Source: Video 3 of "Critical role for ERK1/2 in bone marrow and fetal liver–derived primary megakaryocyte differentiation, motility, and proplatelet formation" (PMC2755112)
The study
The authors grow megakaryocytes, the large cells that make platelets, from mouse bone marrow or fetal liver progenitors using thrombopoietin. They use inhibitors to test what the MEK-ERK1/2 and p38MAPK pathways do in differentiation, migration and proplatelet formation.

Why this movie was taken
It is the MEK inhibitor condition of the migration assay. Mature megakaryocytes from C57BL6 mouse bone marrow were left to adhere to a fibronectin-coated coverslip, which was placed on a Dunn chamber at 37°C. The outer well held the chemokine SDF1α (300 ng/mL) and the MEK inhibitor PD184161 (10 µM). Other movies show cells without the inhibitor or with other drugs. It is a single panel of transmitted light (differential interference contrast), with no fluorescent marker. One frame was taken per minute; the printed clock runs from 1 to 215 min. There is no scale bar, and the direction of the gradient in the frame is not stated.

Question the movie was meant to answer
How do bone marrow megakaryocytes behave in an SDF1α gradient when MEK is inhibited: do they move, how far, and in what direction?

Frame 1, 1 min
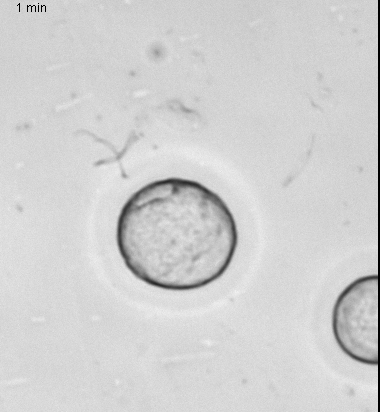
A mature megakaryocyte, a large polyploid cell that will eventually make platelets, sits on fibronectin, which it can grip through integrins such as α5β1 and αIIbβ3. In the classical view, megakaryocytes migrate through marrow to sinusoids and extend proplatelets into the blood, although tracking in intact marrow found them almost sessile and mostly already beside vessels (PMC5527048). SDF1α acts on megakaryocytes through CXCR4, a Gi-coupled receptor whose signals include the ERK pathway (PMC11276893). In other migrating cells, ERK supports actin-driven protrusion, myosin contraction and adhesion turnover. Here PD184161 should stop MEK from activating ERK, so the test is whether the cell can still polarise and travel when SDF1α is present.

At the start the cell shows no front or rear. It is nearly circular with a smooth, sharp margin and has no lamellipodium, trailing tail or proplatelet, and the neighbour cut off by the frame edge looks equally round. Cortical tension probably still outweighs spreading, so the cell is likely only lightly attached. Its cytoplasm is finely granular, and a clear crescent lies under the cortex on one side; this could be a vacuole, a membrane fold or a local cortical separation. The branched strands nearby have no visible link to the cell and may be debris. One frame cannot show whether roundness reflects MEK inhibition or simply recent plating.

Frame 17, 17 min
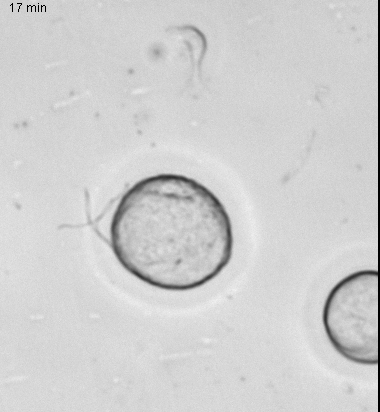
The megakaryocyte is turning slowly on the spot rather than migrating. The subcortical crescent shifts steadily round the rim, and a dark granular streak on the opposite side swings with it; the interior turns clockwise by about 25° in all four quarters alike. The cell body therefore turns as one unit, which would fit weak or few fibronectin contacts; slow fluid flow could push it, or uneven cortical activity could turn it. A rotating cytoplasm inside a fixed cortex is also possible. A small dark speck seen near the cell's centre does not turn or shift but stays with the background marks, so it may lie outside the cell.

The cell centre moves only 2-3% of a diameter, and its edge remains round, with no lamellipodium, tail or proplatelet. Its round neighbour has edged slightly inward, too little to tell creeping from slight spreading. So neither cell has visibly polarised in SDF1α so far, which would fit impaired protrusion under MEK inhibition, although 16 minutes without a control cannot show that.

The four-armed strand travels from one side of the cell to the other, so it is loose material rather than a proplatelet of this cell.

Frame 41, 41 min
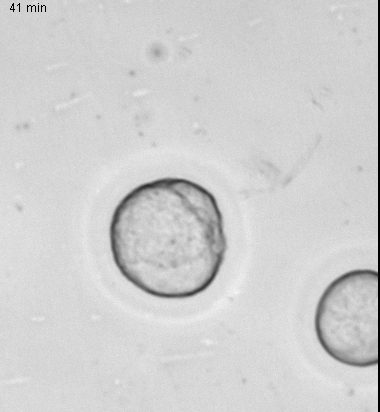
The megakaryocyte keeps turning on the spot while one side becomes asymmetric, but it still is not migrating. Its interior rotates clockwise by roughly another 25°, about 50° since the start, and the cytoplasm opposite the crescent turns along with it, so rotation of the whole cell body remains the simplest reading. As it turns, the narrow subcortical crescent widens into a clear segment, set off from the granular cytoplasm by an oblique dark band. The overlying margin gradually flattens and roughens, and by 41 min bears a small bulge. Local cortical remodelling or contraction, with granules excluded from an actin-rich zone, would explain this; a membrane fold or a shallow bleb is also possible.

The cell centre shifts by only 4-5% of a diameter, with no lamellipodium or tail. Such easy turning suggests few firm fibronectin contacts. ERK-independent cortical activity probably persists despite the drug, though this movie cannot verify inhibition. The neighbour moves further into view by roughly a tenth of its diameter at an unchanged curvature, so it is probably shifting rather than spreading.

The changing strand-like object that passes this side approached from outside, so it is not a proplatelet shed by this cell.

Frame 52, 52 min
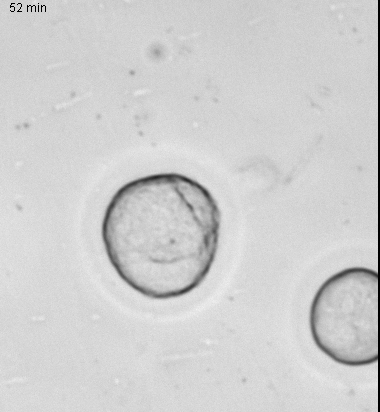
The large megakaryocyte begins to change place as its turning slows. Over these 11 minutes its interior rotates less than 10° further, while its centre shifts about 6% of its diameter, several times faster than before. Its neighbour shifts slightly less, in the same direction and mostly before about 47 min. A shared, weak chemotactic response is possible, but such parallel movement fits passive drift of loosely held cells at least as well. Surrounding marks end where they began, which argues against stage drift only if they lie on the coverslip. There is still no lamellipodium or tail to suggest active crawling.

The large cell's cortex is still remodelling. The small bulge flattens away, as a bleb or ruffle would when recaptured by the cortex, while the cell lengthens slightly. The oblique band sharpens, and an opposing arc becomes clearer, leaving granular cytoplasm between two paler zones. Organelle exclusion or membrane folds could explain these, possibly with nuclear lobes contributing.

The central dark speck does not move with the cell, so it is probably a mark outside it.

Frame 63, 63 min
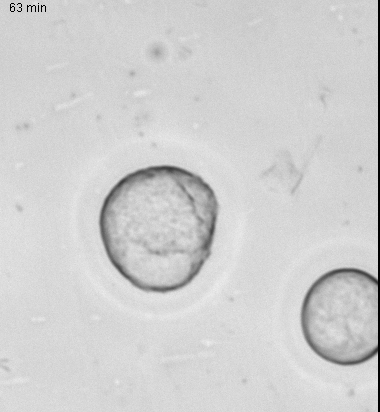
The two megakaryocytes now move in different directions, which weakens my suggestion that a shared drift or gradient response carries both. The large cell gradually shifts by about 7% of its diameter, while its neighbour moves roughly 10% of its own, mostly at right angles to that path and toward the large cell's side. The neighbour keeps its size, so it is moving rather than spreading. Weak, individual crawling over fibronectin or uneven local fluid flow could explain this. The large cell's turning has almost stopped, only about 5° here, as its translation reaches its fastest so far; firmer contact with the fibronectin would do this, though adhesion is not visible. Neither cell has a lamellipodium or tail, so directed migration remains unproven under MEK inhibition.

The large cell's granular cytoplasm now meets the pale trailing region at a longer, clearer boundary that travels with the cell. Organelles are probably excluded there, although a fold or lobed nucleus remains possible. A small point forms on its roughened flank, then blunts as that side straightens, suggesting continued local actomyosin activity. The clear segment faces partly across the path, so this asymmetry is not yet a convincing front-rear axis.

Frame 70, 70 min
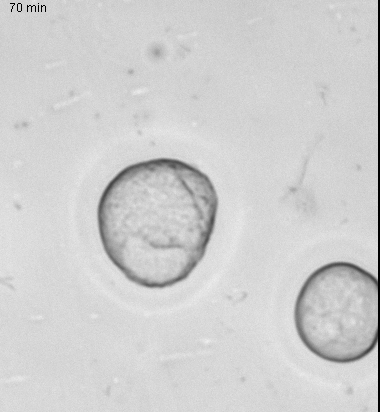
Both megakaryocytes creep on slowly, but some of this apparent motion is shared by the marks around them. These marks, which I called fixed at 52 min, shift together by 1-2% of the large cell's diameter, so slight stage drift is likely. Relative to them, the large cell moves only about 3% of its diameter and its neighbour perhaps 5%, on diverging but partly shared courses. Weak crawling or passive displacement would both fit.

The large cell becomes slightly pear-shaped: its broad granular side advances a little more than the pale, tapering end, while the roughened flank smooths. Cortical contraction at the pale end could begin to set a rear, probably without needing ERK, but no lamellipodium forms and the lengthening is only 2-3%.

The nearby strand tethers a thin body that tumbles between ring-like and fan-like views, perhaps a red cell ghost or platelet-sized fragment. It has no visible link to either megakaryocyte. Loose material thus moves abruptly while both megakaryocytes move gradually, suggesting they are not floating freely.

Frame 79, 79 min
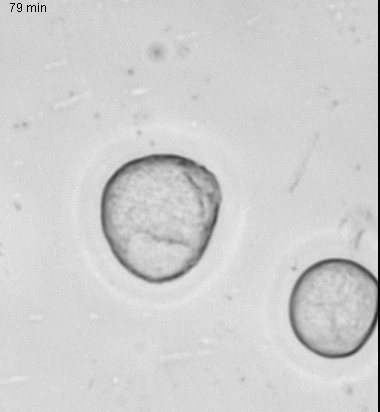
Both megakaryocytes keep creeping, and because the surrounding marks now stay fixed, this displacement is real rather than stage drift. The large cell advances about 5% of its diameter with its broad granular side leading, and its neighbour about 8%, on partly shared courses. Loose fragments move in other directions, which argues against one uniform flow carrying everything; slow crawling becomes more likely, though weak passive displacement remains possible.

In the large cell, the tapering pale end draws in about as far as the opposite margin advances, so the cell translocates without lengthening. Its shoulder bulges and the internal bands rearrange, consistent with continuing cortical remodelling. Residual actomyosin activity may suffice under MEK inhibition, but no lamellipodium forms and the gradient direction is unknown.

The thin body leaves the strand, so my lasting tether was wrong. It reaches the neighbour's margin at 77 min and is off it by 79 min: a passing contact, not a bleb or a shed platelet.

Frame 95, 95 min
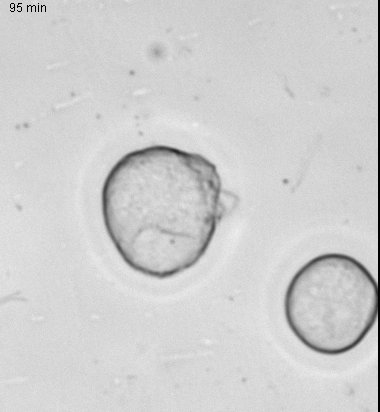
The large megakaryocyte keeps creeping with its broad granular side ahead. After correcting for slight stage drift, it moves about 6% of its diameter in 16 minutes, no faster than before, and its neighbour about 7% on a partly shared course. The leading margin gains slightly more than the tapering pale end draws in, so the cell lengthens by only about 2%. Its axis now holds across several intervals, which favours weak crawling over random drift, probably powered by residual actomyosin. Still, no lamellipodium forms, and this course cannot be tied to SDF1α.

The flank becomes more angular and rough, suggesting local cortical tension. The pale region gains a curved, nearly closed boundary, making a nuclear lobe or membrane-bound compartment more plausible than simple organelle exclusion.

The thin body crosses from the neighbour, showing ring, disc and cup views that fit a red cell ghost, and reaches or overlaps the rough flank by 95 min. The new "projection" there is therefore this visitor, not a proplatelet.

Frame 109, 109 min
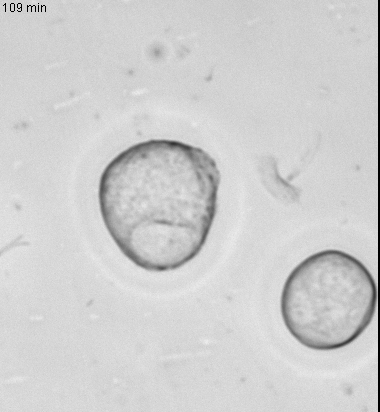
The large megakaryocyte keeps its slow pace and heading, moving about 5% of its diameter in 14 minutes relative to the surrounding marks. Its pale end draws in as far as its granular side advances, so the cell translocates without lengthening, which favours weak crawling with low polarity. Its neighbour covers about 4% of its own diameter on a partly shared course, so slow passive displacement is not excluded. MEK inhibition has not visibly abolished all movement, but neither cell forms a lamellipodium.

The pale rear region gradually becomes a smooth, nearly complete oval that travels with the cell. A nuclear lobe or large vacuole now fits better than a simple fold; a nucleus often lies toward the rear in other crawling cells. The opposite shoulder keeps a shallow, clear bulge outside dark streaks, probably cortical remodelling or a small bleb.

The thin body has left the flank by 100 min and meets the strand again from about 102 min. The flank's contour stays intact, so nothing was shed.

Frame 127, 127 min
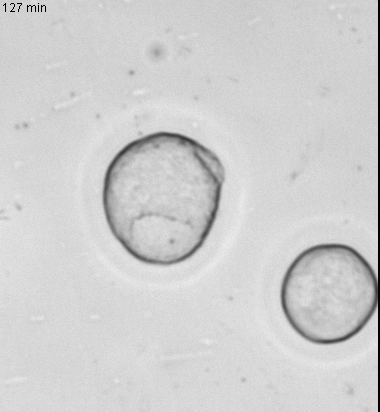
The large megakaryocyte keeps creeping with its granular side ahead, about 5% of its diameter in 18 minutes after correcting for slight drift, still without a lamellipodium. Its pear shape relaxes as the pale end broadens, so the weak front-rear shape does not develop into stable polarity. Its neighbour stays round and moves about 7% of its diameter on a partly shared course. The thin body leaves the strand and exits in broadly the same direction, so a weak current remains possible alongside residual crawling.

The clear shoulder bulge becomes a smooth dome over a dark line, as if membrane had lifted from an older cortex, although it has lasted far longer than a typical bleb, which swells within tens of seconds (PMC9337749) and retracts over 1-2 minutes (PMC4632591); a slow, granule-free cortical protrusion also fits. Sharper focus at 127 min probably exaggerates its boundary and that of the oval. The oval travels with the cell, still consistent with a nuclear lobe or vacuole, but the dark speck within it lies exactly where the central speck lay at the start and stays with the background, so it is a mark outside the cell, over which the cell is passing, rather than a nucleolus.

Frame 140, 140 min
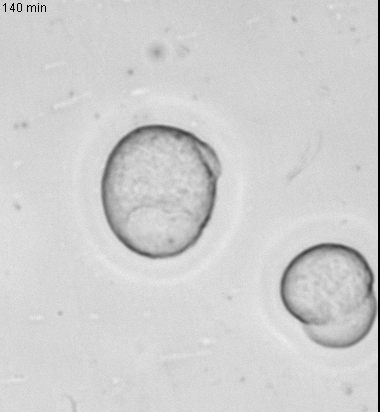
The neighbouring megakaryocyte, round until now, abruptly throws out a very large bleb. Its margin is intact at 136 min; by 138 min a faint, smooth bulge has emerged on the side away from the large cell, and by 140 min it spans about three-quarters of the cell's width. The granular body shrinks as the bulge fills, and notches mark its neck, so cytoplasm has probably been squeezed through a weakened or detached patch of cortex by actomyosin tension, at first leaving most organelles behind. This suggests contractile force can still act under the inhibitor, though early injury or apoptosis could look the same and nothing here reports tension directly. The bulge is too broad for a proplatelet. It points largely opposite the cell's earlier slow creep, so if the cell follows it, that would be a reversal.

The large cell creeps on, about 6% of its diameter, without a lamellipodium. Its shoulder dome persists; the neighbour's bleb makes membrane detachment there more plausible.

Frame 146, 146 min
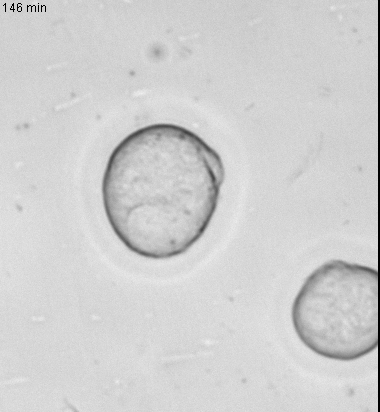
The neighbouring megakaryocyte moves its cell body into the bleb instead of retracting it. Granular cytoplasm fills the bulge and the neck opens within about two minutes, so the cell is nearly round again by 142 min. The bleb side keeps advancing while the opposite margin draws in and wrinkles to a small peak. The former neck also slides back along the flank, as if the old cortex were contracting toward the rear and a new cortex forming under the bleb membrane. Correcting for slight stage drift, the cell shifts by roughly 15% of its diameter in six minutes, far faster than before, although the frame edge hides part of it.

The bleb therefore acts as a leading protrusion. This resembles the bleb-driven movement of other cells, some of which form a large front bleb that is never retracted (PMC9337749), powered by myosin pressure rather than a lamellipodium, and it makes lethal injury less likely. One event, largely opposite the earlier creep, does not show chemotaxis.

The large cell barely moves beyond the drift, and its shoulder dome persists without being filled by granules.

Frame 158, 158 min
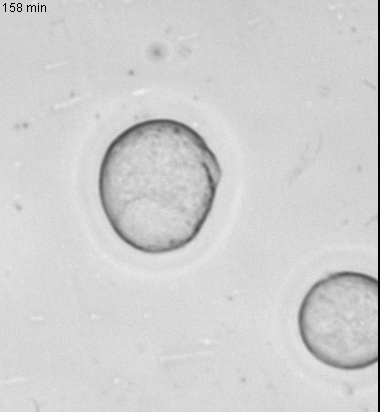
The neighbouring megakaryocyte finishes its bleb-driven step, then rounds up and nearly stops. It first continues in the bleb's direction, away from the large cell, but little further shift occurs after about 154 min; after correcting for slight drift, the total is roughly 12% of its diameter. The wrinkled rear peak becomes ragged, flattens by 150 min and smooths into the rim by 158 min, leaving a small tuft. The old cortex has probably contracted and been absorbed as an even cortex re-formed. The recovered shape further weakens early death as an explanation. No second bleb has followed so far, so this looks like one discrete step rather than sustained migration, and it may not be a response to SDF1α.

The large cell resumes its creep, about 4% of its diameter, granular side ahead and pale end drawing in equally. Its shoulder dome becomes pointed over the dark line, suggesting a tightening or folding membrane, but no lamellipodium forms. The speck near the pale oval stays with the background again, supporting a position outside the cell.

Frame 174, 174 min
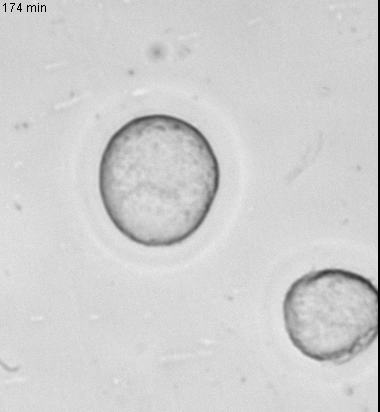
The neighbouring megakaryocyte enters a second cortical episode and steps again behind a bleb. It creeps slowly, with only slight angular distortions, until 166 min. Its rim is finely crinkled at 169 min, and at 170 min short spikes and tufts stand out around the whole visible margin as the cell shrinks by roughly 8%. Actomyosin probably contracts the whole cortex, leaving excess membrane in folds; water loss or early apoptosis could look similar. By 172 min clear membrane has lifted off the flank, outside a dark arc of old cortex. By 173 min the bulge has swept clockwise onto the side facing the large cell, and by 174 min granular cytoplasm has filled it and that margin is smooth, while a layered edge remains on the opposite flank. The leading margin gains about 15% of a diameter, mostly after 166 min. This largely reverses the step of 138-158 min, so the cell does not hold one direction in SDF1α.

The large cell keeps creeping, about 4% of its diameter. Its shoulder dome gradually vanishes as granular cytoplasm fills up to it and the dark line merges with the rim. It was probably reabsorbed rather than shed. No lamellipodium forms.

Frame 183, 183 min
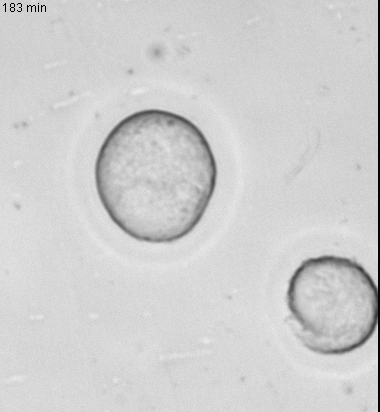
The neighbouring megakaryocyte sends a bleb travelling around its rim. From the layered flank facing away from the large cell, membrane lifts further off by 175-177 min, leaving the old cortex as a dark line inside. Granular cytoplasm fills the bulge by 179 min, and by 183 min its open end has swept clockwise through roughly a quarter of the circumference, with a smooth, dark margin behind it. Actomyosin pressure is probably peeling membrane from cortex at one end while new cortex seals the other, as in the "circus movements" of other blebbing cells; the shorter sweep at 172-174 min ran the same way round. Whole-cell rotation could contribute. This orderly resealing argues against simple lysis, though not against early apoptosis. The cell shifts by about 10% of its diameter, mostly across its previous path, so this cortical activity gives little consistent direction.

The large cell creeps 3-4% of its diameter on its usual heading, without a lamellipodium or bleb.

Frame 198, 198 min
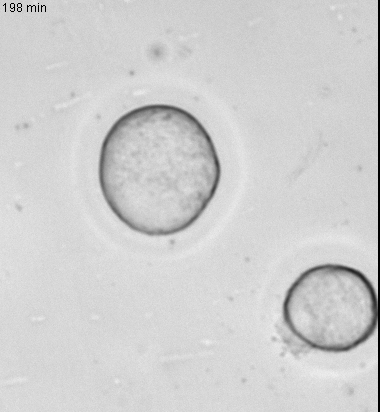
The neighbouring megakaryocyte closes its travelling bleb, gathers surplus surface into a tuft and begins to turn. At 185 min the bleb still lies outside the old cortex. By 188 min much of the rim is crinkled and by 191 min it is mostly smooth, so the cortex has probably contracted and resealed. A ragged tuft stays on one flank, at first about 40° from the direction of the large cell. It then moves counterclockwise and spreads into grains outside an intact rim by 198 min. The interior, including a clear oval near the tuft, turns the same way by roughly 30° from about 188 min, so the cell body is probably rotating and carrying the tuft. Small loose grains also begin to appear in the medium around this cell, where there were almost none before, so some material is probably being shed. This could be folded membrane, old cortex or vesicles, with early apoptosis still possible; it is not a proplatelet. The body becomes about 10% shorter along one axis and shifts only slightly.

The large megakaryocyte creeps about 6% of its diameter on its usual heading, its rear drawing in slightly more than its front advances. The stationary speck first seen near its centre, then against the pale oval, emerges behind it, confirming real translocation. The oval fades, perhaps from a focus change, and still no lamellipodium forms.

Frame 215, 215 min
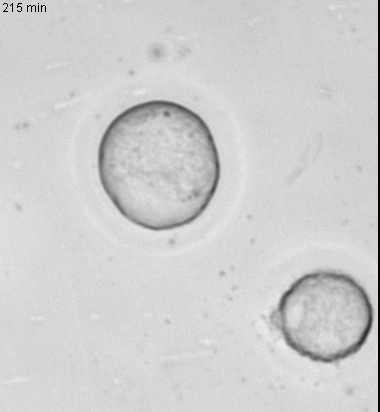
The neighbouring megakaryocyte reverses its turning and enters a third cortical episode. It holds still until about 203 min, then its interior rotates clockwise by roughly 30° by 213 min. The clear oval, perhaps a vacuole or nuclear lobe, and the tuft outside the rim move round with it, undoing most of the earlier counterclockwise turn, so this is probably rotation of the whole cell rather than surface sliding. By 212 min the flank opposite the tuft looks layered, and by 215 min much of the rim is crinkled, as at 169-171 min, suggesting renewed actomyosin contraction. The cell shifts about 10% of its diameter, mostly after 209 min and roughly across its line to the large cell. The tuft shrinks while more loose grains collect in the surrounding medium, up to about a dozen, so the cell is probably shedding vesicles or membrane scraps; early apoptosis remains possible.

The large cell creeps about 4% of its diameter on its usual heading. Its pale oval reappears, so the earlier fading was probably focus. Neither cell ever formed a lamellipodium or proplatelet. The large cell's slow creep totals less than one diameter, which fits limited migration under MEK inhibition, but without controls or a known gradient direction this movie cannot establish cause or chemotaxis.

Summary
Two mature megakaryocytes rest on fibronectin, where integrin grip, actin protrusion and myosin contraction would normally turn CXCR4 signals into migration. With MEK inhibitor present, both stay almost round and never form a lamellipodium, stable tail or proplatelet.

The large cell first turns on the spot, about 50° clockwise by 41 min and 65° by 63 min, while its cortex remodels on one side. Its turning then nearly stops as it starts to travel, fastest from about 41 to 80 min, and it creeps on a nearly constant heading from about 63 min to the end. Its rear usually draws in about as far as its front advances. A clear shoulder dome persists from about 109 min and is absorbed by 174 min.

The neighbour first drifts slowly on a partly shared course. At 138-142 min it throws out a giant bleb and moves its body into it, largely reversing its course. At 169-174 min its whole rim bristles and crinkles, and a second bleb on the other side turns it back. It carries another bleb around its rim at 175-188 min, then turns one way and back again with a ragged tuft attached, while loose grains collect around it, and crinkles once more by 215 min. Actomyosin contraction probably drives these events. Residual crawling probably moves the large cell, but weak passive displacement is not excluded.

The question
The movie answers this partly. Both cells move, but little. The large cell's net shift over 214 min is about 0.6 of its diameter, mostly along one heading (compare 1, 63, 109, 158 and 215 min); a fixed speck first seen near its centre ends up behind it. The neighbour travels more than a diameter in all but ends only about half a diameter from its start, because it reverses after 138 min and again by 174 min; the frame edge hides part of it early on. The two cells share no sustained direction. The gradient direction is not stated, so chemotaxis cannot be judged, and without a scale bar distances stay relative. Limited movement fits MEK inhibition, but two cells without a control or an ERK readout cannot show that the drug caused it, and megakaryocytes tracked in intact marrow without a drug are also nearly sessile (PMC5527048).

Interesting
First, the neighbour moves into blebs (138-146 and 172-174 min) and later carries one around its rim (175-188 min). In confined melanoma cells, MEK-ERK activity was needed for the cortical tension that drives large leader blebs (PMC4522647), so big blebs here suggest either that megakaryocytes do not need ERK for this or that inhibition was incomplete. Early apoptosis, with shedding of the grains, is the other reading. I am confident of the blebs, not the cause. Blebbistatin or ROCK inhibition, with annexin V, an ERK reporter and an F-actin reporter, would test this, with and without PD184161.

Second, the large cell exchanges turning for travel: rotation fades from about 1.6° to 0.4° per minute as translation rises, and its outline gains about 15% in area by 95 min and then stays nearly level. It may be gaining adhesion and spreading slightly; swelling or focus could add to the area. I am sure of the rotation and its timing, and only guessing at adhesion. Interference reflection imaging of its contacts, with confocal volume measurements, would tell.

Third, the large cell keeps a pale oval toward its rear for much of its creep (clear at 109 and 158 min), suggesting internal polarity without a visible protrusive front. The position is fairly sure; whether it is nucleus or vacuole is not. A live DNA dye and a membrane dye would tell.

